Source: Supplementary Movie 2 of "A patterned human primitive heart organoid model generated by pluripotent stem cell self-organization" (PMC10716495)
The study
The authors make heart organoids from human pluripotent stem cells, first as embryoid bodies steered to the cardiac lineage by timed Wnt pathway modulation, then kept in RPMI/B27 medium until day 20. From day 20 to day 30 they compare four culture media: control, maturation medium (MM), enhanced maturation medium 1 (EMM1) and EMM2/1.

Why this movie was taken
It is one of four matching live recordings, one per medium, of a representative day 30 organoid. This one was grown in MM, which is RPMI/B27 with added fatty acids (palmitate, oleate, linoleate), L-carnitine and T3 hormone. The cell line is not given for the movie; the paper's default is the human iPSC line L1. Single panel, brightfield, 10X magnification, no fluorescent marker; the large dark object in the centre is the organoid. The smaller objects around it are not identified. Black scale bar, lower right, 200 µm. There is no printed clock, and the frame interval and duration are not stated.

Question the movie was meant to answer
How does a live day 30 organoid grown in MM look and behave over the recording?

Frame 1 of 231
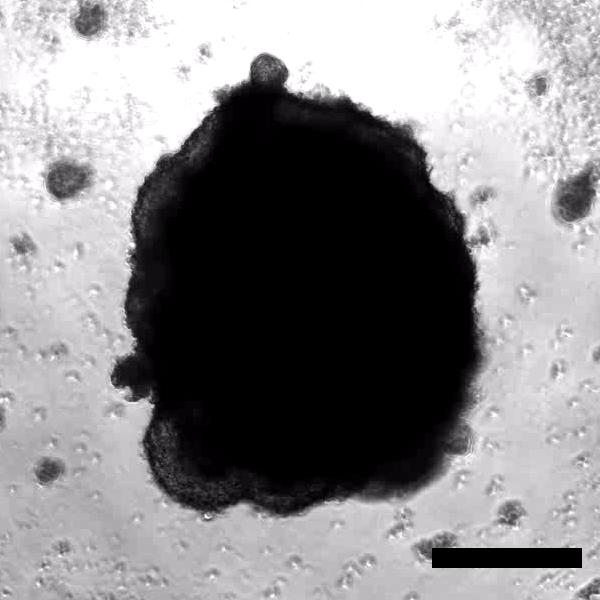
This human heart organoid is a self-organised ball of tissue. Work on such organoids describes cardiomyocytes as the main cell type, along with epicardial, endocardial, endothelial and stromal cells, often around internal chambers, although unlabelled brightfield cannot tell these apart here. In cardiomyocytes, an action potential opens L-type calcium channels, the sarcoplasmic reticulum releases more calcium, and sarcomeres shorten; gap junctions pass the excitation on, so the tissue can beat as a unit without outside pacing. MM adds fatty acids, carnitine to carry them into mitochondria, and T3, which together should push the cells from fetal-like glycolysis toward oxidative metabolism and a more mature contractile programme. The recording can test whether this tissue beats, how regularly, and whether all of it moves together.

By the scale bar, the organoid is roughly 470 by 580 µm, and its core is thick and dense enough to block the light, so any chambers are hidden. Its thinner margin transmits some light and forms lobes and a few rounded buds, suggesting uneven growth or loosely attached cell clusters. The surrounding clumps and small particles are probably shed cells or debris. The border looks continuous and intact, but one frame cannot show whether the tissue is contracted or relaxed.

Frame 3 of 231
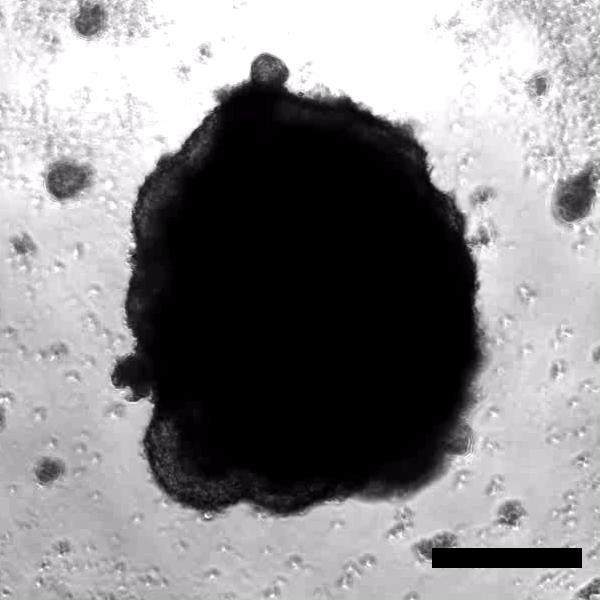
The organoid shows no inward contraction in any of these three frames, but it does not stay perfectly still. Frames 1 and 2 match, then by frame 3 the right border swings outward and upward together with the left flank and the upper bud by roughly half a micrometre to one micrometre, while the free clusters hold their places. The whole margin therefore shifts as one body, too little for a strong beat and in the direction of re-expansion more than shortening. It could be the elastic recoil at the end of a beat that fell between frames 2 and 3, with SERCA returning calcium to the sarcoplasmic reticulum and cross-bridges letting go, but this is a guess.

No frame here catches the muscle shortened, and with no stated frame interval the shift alone cannot settle whether the tissue beats. The margin gives a baseline: a captured beat should pull the border inward and then release it, while the unattached clusters stay largely in place.

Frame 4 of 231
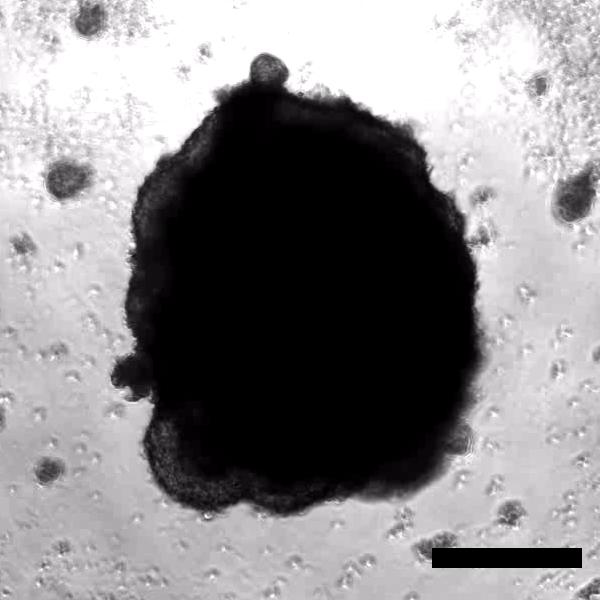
The organoid eases back toward its starting outline across this step: most of the small outward swing of the right border, upper bud and left flank at frame 3 is undone by frame 4. No sarcomere shortening reaches the surface, so the muscle is probably relaxed and the movement is passive settling, as a soft viscoelastic tissue would show after a recoil. This weakly favours a beat just before frame 3, but no contracted state has yet been seen, and without a frame interval the length of the pause cannot be judged.

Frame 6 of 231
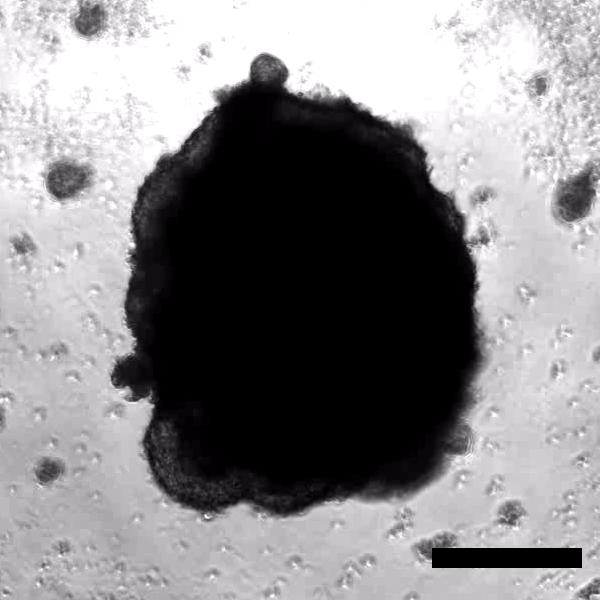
The organoid stays mechanically quiet through frame 6. Its border on the upper flank keeps the same notches and fringe, the buds at the upper pole and left flank have not been drawn inward, and the margin has settled back to the outline of frames 1 and 2. The cardiomyocytes are therefore passing no detectable shortening to the surface, which fits a tissue resting between beats, with calcium low in the cytosol and the sarcomeres relaxed, though that calcium state is inferred and not seen.

A non-beating organoid would rest in the same shape, so this short stretch says nothing yet about rate, rhythm or the effect of MM.

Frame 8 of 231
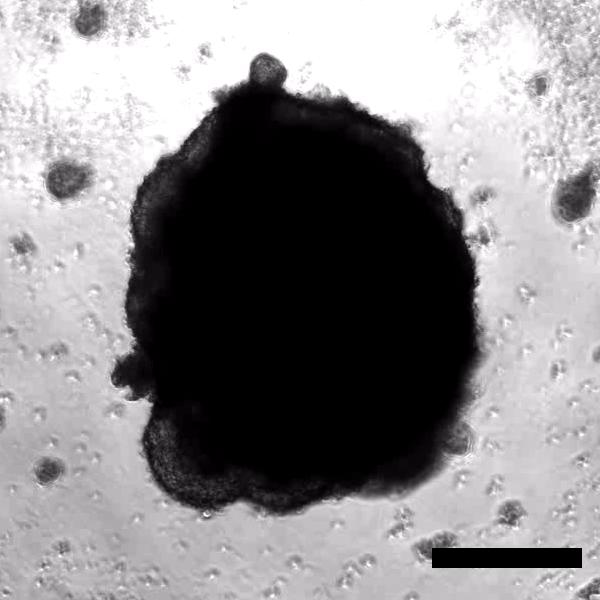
The organoid contracts: its margin, still through frame 7, moves all at once by frame 8. The lower border lifts inward by about 1 to 2 µm, the opaque tissue draws back from the small bud on the lower right by about 2 µm, exposing more of it, and the right and upper right flanks slide 3 to 4 µm along their own edge toward the upper pole. The silhouette shrinks by about 0.8%. The free clusters keep their places, so this is the tissue moving, not the stage or the medium.

The likely cause is a spreading action potential, with calcium release shortening sarcomeres and the force reaching the surface through cell junctions and matrix. The motion is uneven: the left flank and the lower left lobe move about a micrometre outward to the side even as the lobe's lower part lifts, and the whole body turns by almost one degree. Rotation and a small shift of the organoid therefore account for part of the border movement, but the smaller silhouette suggests real shortening, or some movement in depth, as well. Release back to the resting outline would confirm a beat.

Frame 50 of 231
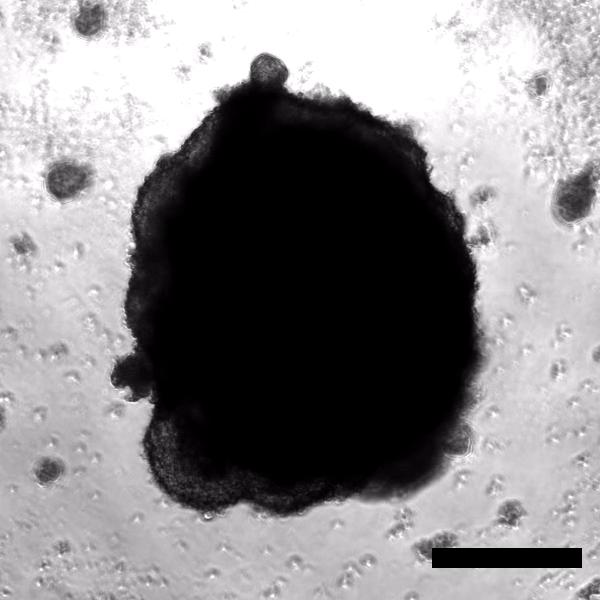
The organoid's muscle has kept beating and is at rest again at frame 50. Since frame 8 the border has pulled in and let go five more times, near frames 15, 23, 30, 37 and 44, about every seven frames, and each pull is released within one to two frames. Every time, the opaque tissue uncovers the lower right bud and then covers it again, and the right flank slides toward the upper pole and back, which makes the frame 8 movement the first captured beat of a series.

The near-steady spacing fits pacemaker-like cells driving a connected muscle through gap junctions. In each diastole SERCA and the sodium-calcium exchanger have probably cleared cytosolic calcium, letting cross-bridges detach while stretched matrix and titin restore tissue length. By frame 50 the margin is back at the outline held before frame 8, and the buds are still attached, which argues against lasting contracture or progressive loss of surface tissue. Beats per minute remain unknown without a frame interval, and any effect of MM needs the matching control.

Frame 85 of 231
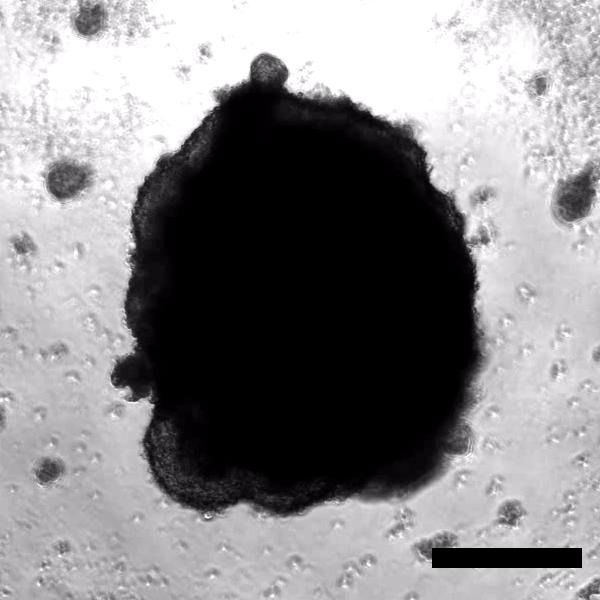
The organoid beats on at the same pace and is caught at rest at frame 85. Five more contractions pass through the tissue, near frames 51, 58, 65, 72 and 79, again about seven frames apart and of similar size, each followed by a small outward overshoot of the right border that dies away over the next few frames. The overshoot probably reflects elastic recoil of matrix and titin after the cross-bridges detach, with the whole organoid rocking slightly.

The relaxed outline at frame 85 matches that at frame 50: the upper right flank and lower right border coincide, the opaque tissue covers the lower right bud to a similar extent, and the left bud keeps its notch. The cells have therefore probably cleared calcium fully enough after each beat to avoid a growing residual tension, and the matrix and junctions have held the loose buds in place. A rhythm this even suggests one dominant pacemaker region, though brightfield cannot locate it.

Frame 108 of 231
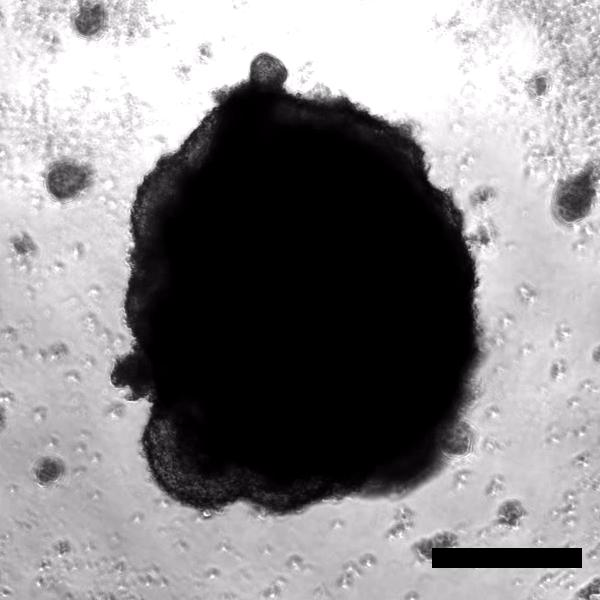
The organoid is contracting again at frame 108, with the same pattern as at frame 8. The opaque tissue draws back about 3 µm from the lower right bud, the lower border lifts, the right and upper right flanks slide about 3 µm toward the upper pole, and the silhouette shrinks by about 0.9%, while the free clusters stay put. The lower left lobe again moves about a micrometre outward to the side as it lifts. Earlier beats peak near frames 86 to 87 and 101.

Between them, frame 94 catches only the tail of another beat: the right flank is still displaced by 2 to 3 µm while the lower right border has already released. Its peak probably fell in a gap between recorded frames, so the seven-frame rhythm continues unbroken. The same frame shows that release is not simultaneous, with the right flank relaxing after the lower right, from slower conduction, slower local relaxation or passive swing. The shared pattern from beat to beat probably reflects stable coupling: excitation recruits the connected muscle through gap junctions, and the same tissue architecture directs the force each time. The smaller silhouette suggests that rotation alone does not make the motion.

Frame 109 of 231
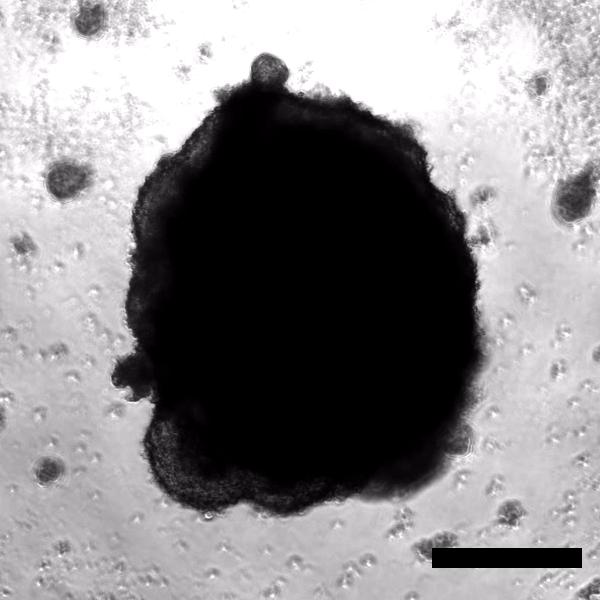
The organoid's muscle relaxes within this one frame step. The right and lower right borders move back out by a few micrometres and the opaque tissue again covers part of the lower right bud, while the lower left lobe eases inward and the left bud's notch reopens. Most of the visible contraction at frame 108 is therefore undone by frame 109, as happened after frame 101. Calcium is probably being cleared by SERCA and the sodium-calcium exchanger, so cross-bridges detach and the stretched matrix and titin recoil.

The left flank and upper bud shift slightly toward the right as the right border swings out further, so the motion combines re-expansion with the whole organoid shifting or rotating. Border displacement thus overstates true shortening on the right and masks it on the left. Quick, near-complete release argues against sustained contracture, but without a frame interval relaxation speed, and any benefit from MM, cannot be judged.

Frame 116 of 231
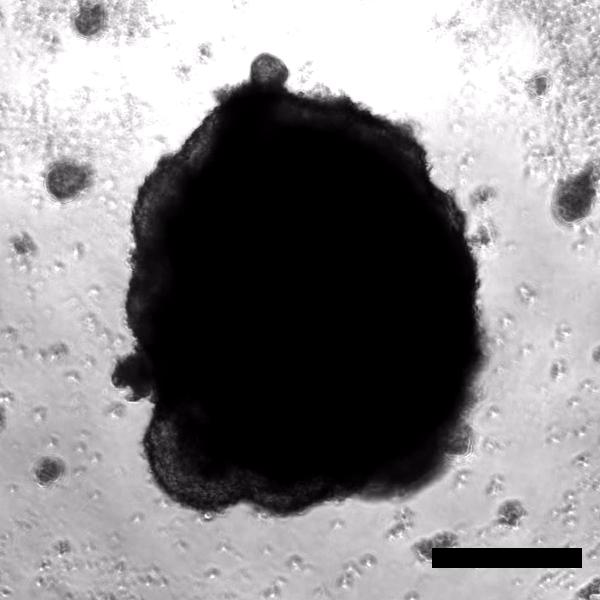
The organoid rests for a few frames after the frame 108 beat, then beats again, with a slight inward start at frame 114 and the full pull at frame 115. The opaque tissue draws back about 2 µm from the lower right bud and the right and upper right flanks slide 3 to 4 µm toward the upper pole, as large a displacement as at frame 108. Seven frames again separate the two peaks, so the pacing holds.

By frame 116 most of the tissue has already released. The lower right border has swung slightly past its resting place and covers the bud again, while the upper right flank is still on its way back, so relaxation once more finishes later there. Calcium is probably being cleared and cross-bridges are detaching across the tissue, with the delay on the right flank due to later excitation, slower local relaxation or passive recoil. The return to nearly the same shape again argues against accumulating tension.

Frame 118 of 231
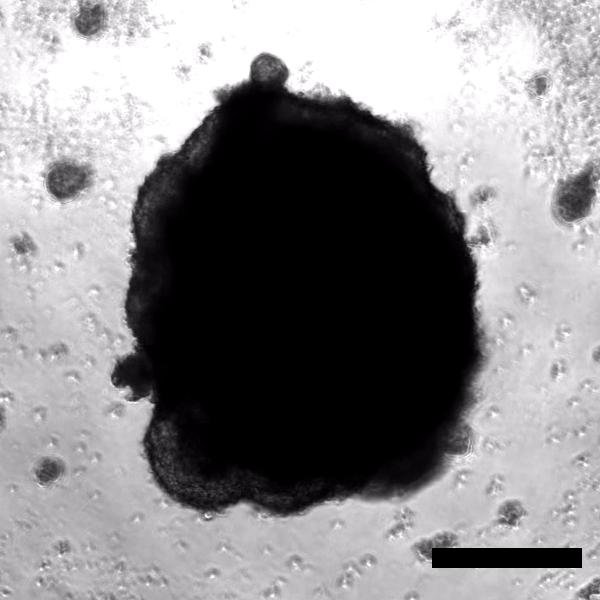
The organoid's muscle finishes relaxing after the frame 115 beat and is nearly at rest at frame 118. At frame 117 the right border sits a little outside its resting line, and by frame 118 this small overshoot has mostly died away, while the upper bud stays seated on its base and the opaque tissue covers the lower right bud again. The movement is coherent around the margin and falls off smoothly, which fits passive elastic recoil after cross-bridge detachment better than a new contraction.

The cardiomyocytes are probably entering diastole, with cytosolic calcium low and pacemaker-like cells starting the next slow drift toward threshold. The last pull was three frames ago, so this quiet is expected in a rhythm of about seven frames. The outline shows no creeping residual tension over this short interval, but it says nothing specific about MM.

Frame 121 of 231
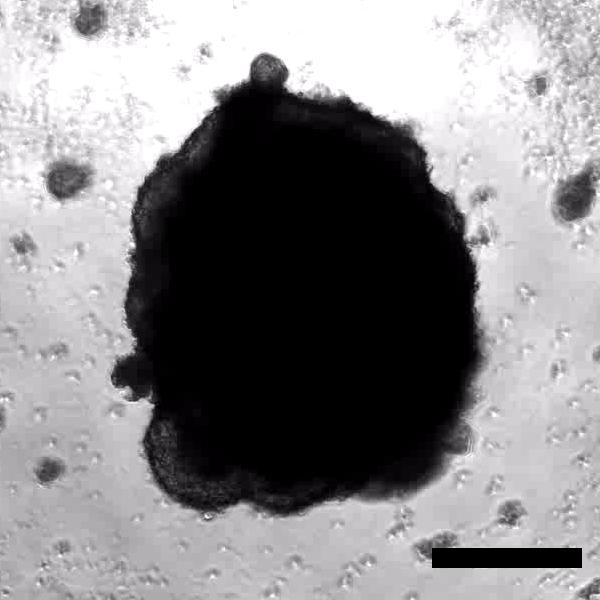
The organoid's muscle remains at rest through frame 121. The notches along the upper right flank, the upper bud and the left bud hold their places, the last trace of the recoil after the frame 115 beat is gone, and the lower right bud is covered as in earlier rests, so no detectable shortening reaches the surface. The rim's fine texture looks smoother at frame 121, but image compression explains that better than a change in the tissue.

The cardiomyocytes are probably late in diastole, with calcium held in the sarcoplasmic reticulum while pacemaker-like cells drift toward threshold. Six frames have passed since the peak at frame 115. If the pacing stays as steady as it has been, the next beat should come around frame 122.

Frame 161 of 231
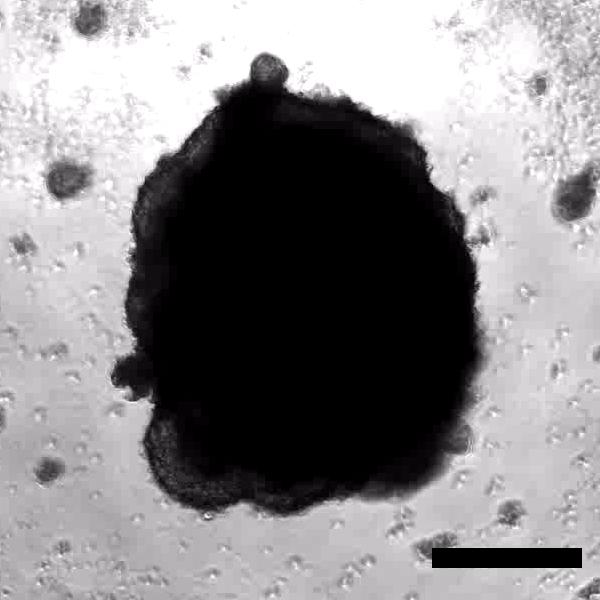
The organoid beats steadily through these forty frames and is back near rest at frame 161. The contraction expected at frame 122 arrives, and five more follow, near frames 129, 136, 143, 150 and 157, so the pacing of about seven frames continues without a missed beat. The last of them pulls the opaque tissue off the lower right bud at frame 157, is partly released at frame 158, and by frame 159 the border has recoiled slightly past its resting line, settling by frame 161.

The right flank, the upper and left buds and the lower lobes at frame 161 match frame 121, and the pulls keep nearly the same size. The muscle therefore cycles between short contraction and full relaxation, with calcium probably cleared well enough to leave no growing tension, while junctions and matrix hold the loose buds in place. An unchanged outline between beats argues against contracture, swelling or tissue loss over this stretch.

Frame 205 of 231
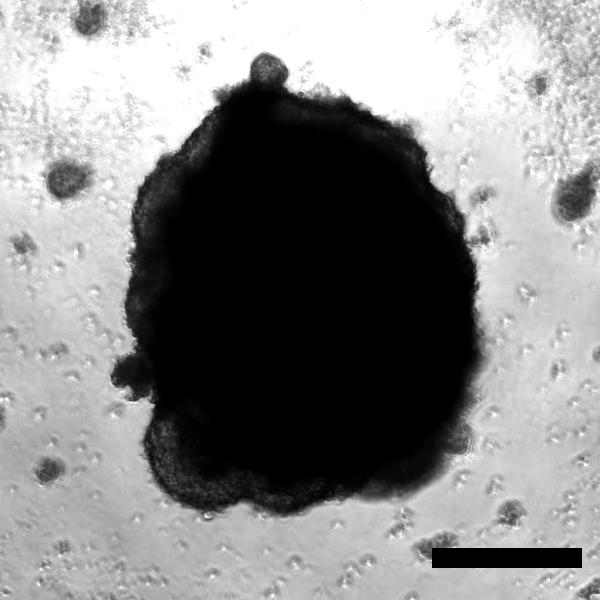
The organoid keeps its rhythm and rests again at frame 205. Six contractions occur since frame 161, near frames 165, 171, 179, 185, 193 and 200, still about seven frames apart. The beat at frame 200 is full-sized: the opaque tissue draws back about 2 to 3 µm from the lower right bud, the right and upper right flanks slide 3 to 4 µm toward the upper pole and the silhouette shrinks by about 0.8%. At frame 201 the lower right has let go while the right flank is still returning, and the margin settles over the next few frames.

Beat size and the order of release are the same as at frame 108, which suggests that excitation and force keep following the same paths through the tissue. At frame 205 the right flank, buds and lower lobes lie where they did at frame 161; the sharper rim texture is better explained by image compression than by remodelling. The cardiomyocytes are probably in diastole, with calcium low and cross-bridges mostly detached. The stable outline argues against lasting contracture, tissue loss or fatigue, but reveals no effect of MM.

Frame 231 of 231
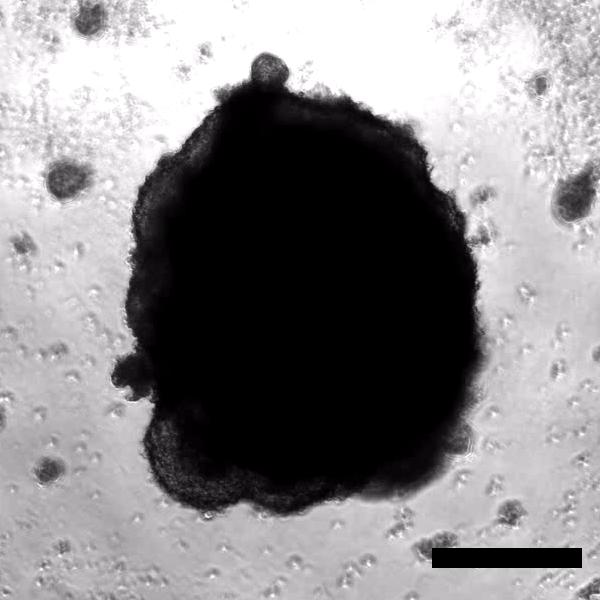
The organoid has just completed another beat and is still settling as the recording ends. Since frame 205 the tissue contracts four more times, near frames 207, 214, 222 and 229. In the last beat the right and upper right flanks slide 3 to 4 µm toward the upper pole and the lower right bud is uncovered at frame 229. By frames 230 and 231 the opaque tissue covers the bud again, a little further than at frame 205, and the upper bud and both flanks sit up to about a micrometre toward the right, as after the frame 108 beat. The tissue swings slightly as a whole after contracting, probably as elastic recoil joins cross-bridge detachment while calcium is cleared.

Across the movie, the organoid contracts about every seven frames with surface movements of a few micrometres, releases within one to two frames and keeps its resting shape and attached buds. This fits paced, mechanically connected muscle without lasting contracture or visible fatigue. Beats per minute stay unknown without a frame interval, and border motion cannot show shortening inside the opaque core. Maturation, metabolism and any benefit of MM need the matching recordings and calcium, electrical or molecular measurements.

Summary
The organoid is spontaneously active heart muscle. Cardiomyocytes probably fire together through gap junctions, calcium release shortens their sarcomeres, and junctions and matrix carry the force to the surface. It beats from the first captured contraction at frame 8 to the last near frame 229. Thirty-one pulls are caught in the contracted state and a thirty-second, near frame 94, only as it releases, with an average spacing of about 7.1 frames. Each is over within one to two frames. In each, all sides of the margin move together by 1 to 4 µm and the silhouette shrinks by just under 1%, while the free clusters stay still, so the tissue moves and not the stage. A small coherent recoil at frame 3 suggests that an earlier beat fell between frames 2 and 3.

After each beat the border swings slightly past its resting place, then settles over the next few frames to the same level, so calcium is probably cleared well enough to avoid growing tension. Resting outlines at frames 1 and 121 agree to within half a micrometre, frame 231 is still settling, and the buds remain attached throughout.

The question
Partly answered. The day 30 organoid grown in MM is a dense, lobed mass of roughly 470 by 580 µm with an intact, budded margin and an opaque core. It beats spontaneously at a nearly steady rhythm, with small surface movements, quick release and no lasting change of shape or loss of beat size. Frames 8, 108, 115 and 200 show contraction, frame 109 the recoil after release, and frames 50, 85 and 121 rest. Beats per minute cannot be given without the frame interval. The whole visible margin takes part in each beat, but parts of it may be dragged passively, so this does not prove that all the tissue contracts. Chambers, cell types, maturation and any effect of MM are not visible. The matching control organoid also beats regularly, so beating alone is not an effect of MM.

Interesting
First, strong and weak pulls seem to alternate along a single border line, especially from frame 8 to 86, which might suggest mechanical alternans. Sampling explains most of it: the apparently weak pulls are beats caught on either side of their peak and spread over two frames, and one beat shape of nearly constant size fits both kinds. Fast imaging with a calcium reporter would exclude a small true alternation.

Second, the right flank releases later than the lower right border. At frames 80, 94 and 158 the lower right is already near rest while the right flank is still displaced by one to three micrometres. Later excitation, slower local relaxation or passive swing could cause this. High confidence in the lag, low in its cause. Voltage imaging with fast recording would separate them. Frame 94 shows only this late stage, so the faint pull there is better read as an unrecorded peak than as a failed beat.

Third, in each beat the right flank slides toward the upper pole and the lower right pulls inward, while the left flank and lower left lobe move about a micrometre outward to the side, with a turn of almost one degree. Contractile muscle may be unevenly distributed, swinging softer tissue aside. The smaller silhouette suggests that rotation in the image plane is not the whole cause, though tilting could still contribute. Strain mapping of the whole margin, followed by troponin T staining of the same organoid, would help.

